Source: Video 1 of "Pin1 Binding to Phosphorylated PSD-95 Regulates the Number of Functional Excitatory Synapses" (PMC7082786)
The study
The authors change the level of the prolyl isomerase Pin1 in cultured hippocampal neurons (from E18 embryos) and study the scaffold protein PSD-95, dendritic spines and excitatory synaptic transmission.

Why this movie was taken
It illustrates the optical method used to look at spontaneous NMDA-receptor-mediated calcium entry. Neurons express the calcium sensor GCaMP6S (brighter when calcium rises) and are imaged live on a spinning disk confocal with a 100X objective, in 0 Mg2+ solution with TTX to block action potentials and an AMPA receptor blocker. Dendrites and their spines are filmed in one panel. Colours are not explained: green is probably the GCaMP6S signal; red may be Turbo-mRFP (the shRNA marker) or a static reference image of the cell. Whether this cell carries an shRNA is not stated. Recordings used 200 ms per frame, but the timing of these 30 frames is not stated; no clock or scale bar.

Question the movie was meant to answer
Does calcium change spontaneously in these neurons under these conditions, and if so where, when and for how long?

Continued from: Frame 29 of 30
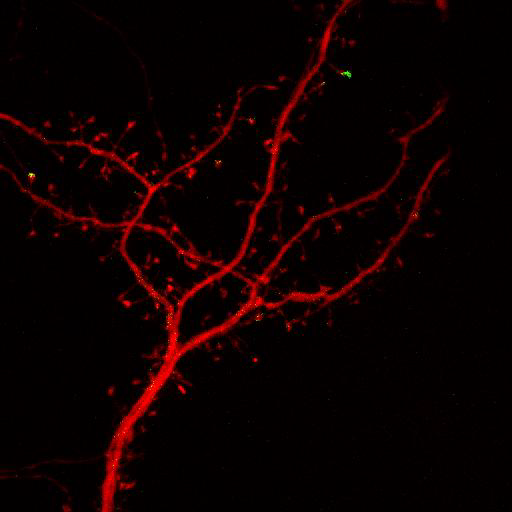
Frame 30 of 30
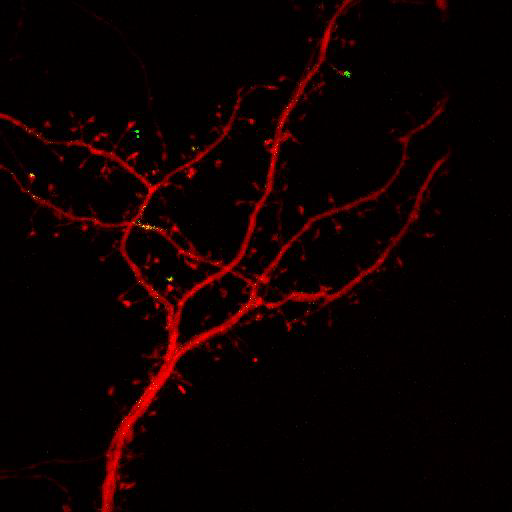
Calcium stays high in the long spine near the top of the ascending dendrite: its GCaMP6s-like signal remains compact in the head, and only a trace reaches the neck. The outer crossing-dendrite head also persists, with new specks on the shaft below. This head-then-shaft order fits slight leakage, but separate shaft entry is possible.

Farther along, the crossing dendrite brightens where it meets the upper left branch, on the stretch that lit weakly in frame 5. No lit spine adjoins it, so a shaft synapse, hidden spine or store release could be responsible. A head beside the left daughter dendrite's fork, modestly active in frame 18, returns more strongly, and the inner-arm spine glows weakly again. Two spots beside a long outer-arm spine appear abruptly but lie off the visible outline, so their compartment is uncertain. The head across the inner arm has cleared.

Through the last frame, calcium has risen spontaneously in scattered heads and short shaft stretches, several of them more than once, usually for one to a few frames, never arbor-wide. NMDA receptor entry remains the likeliest source at spines. No blocker tests it here, but under similar conditions an NMDA receptor blocker nearly abolished such events [PMC6541874].

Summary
Single synapses on this hippocampal dendritic arbor appear to admit calcium independently, and several do so more than once. With TTX present, vesicles should still be released at random. With Mg2+ removed and AMPA receptors blocked, NMDA receptors are the likely route of entry; narrow necks then slow escape while pumps and buffers restore rest.

The arbor began near rest (frame 1). Calcium rose along the ascending dendrite (frames 2-3), then in an upper left spine (4-5), then at several scattered sites, including a long spine near the top of the ascending dendrite (6-8). After a lull (9-10), a patch at the upper left branch's main fork lit briefly (11), an isolated spine-like head fired (12), and two shaft stretches became strong: the tip of the upper left inner arm and the left daughter dendrite (13). Single heads then took turns (14-20), some for a second time. The long spine became active again (21-24) and once more at the end (29-30), with other heads and short shaft stretches active in between. Most events lasted one to a few frames, and clear signal never covered more than about 3% of the visible arbor. Real durations are unknown because the frame interval is not stated.

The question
Yes, calcium changes spontaneously here, so the movie answers "whether" and "where" clearly but "when" only partly. Compact head signals with a dark parent shaft (frames 4-5, 22, 29) show spine-confined rises; frames 13, 27 and 30 show short shaft stretches. The lull and the staggered timing around 21-24 argue against a single arbor-wide trigger. Order and frame counts are visible, but seconds and rates are not. The outline is one still image repeated, so spine movement cannot be judged, and weak specks cannot be separated from noise, so small events may be missed. NMDA receptor entry is inferred, since no blocker is applied, although under similar conditions APV, an NMDA receptor blocker, nearly eliminated spine events [PMC6541874]. Nothing here tests Pin1.

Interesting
1. The same sites fire repeatedly while many visible spines never light up. The long spine is active three times (frames 6-8, 21-24, 29-30); an upper left spine (4-5, 14-15), an outer upper left head (6-7, 16-18), an outer crossing-dendrite head (20-22, 29-30) and a head by the left daughter's fork (18, 30) each fire twice. Their terminals may release more readily, or their heads may hold more responsive NMDA receptors; event rates in similar cultures vary widely between synapses [PMC6541874]. Repetition is fairly sure, a real bias unsure. Longer recordings, compared with chance, followed by PSD-95 and presynaptic staining of the same spines, would test it.

2. Short shaft stretches rise without a clearly lit spine (frames 6-7, 13, 27, 30), and some return to the same place: the left daughter dendrite (12-14, 25, 28), the outer arm at its fork (11, 26-28) and the crossing dendrite (5, 30). Shaft synapses, hidden spines or store release could explain them. Blocking store release made spontaneous dendritic transients rarer in one study [PMC4534843] but left the size of spine events unchanged in another [PMC6541874]. The signals are convincing, their source unknown. APV, and store depletion with thapsigargin, plus volume imaging, would separate these.

3. Signal can run down a spine neck while the shaft stays dark (frames 7, 22, 26), and at the tip of the upper left inner arm it stops sharply on the branch side (13). Dilution and clearance in larger volumes probably confine it; a display threshold could exaggerate this. Moderately sure. Raw intensity profiles, or photobleaching recovery in heads, would test it.

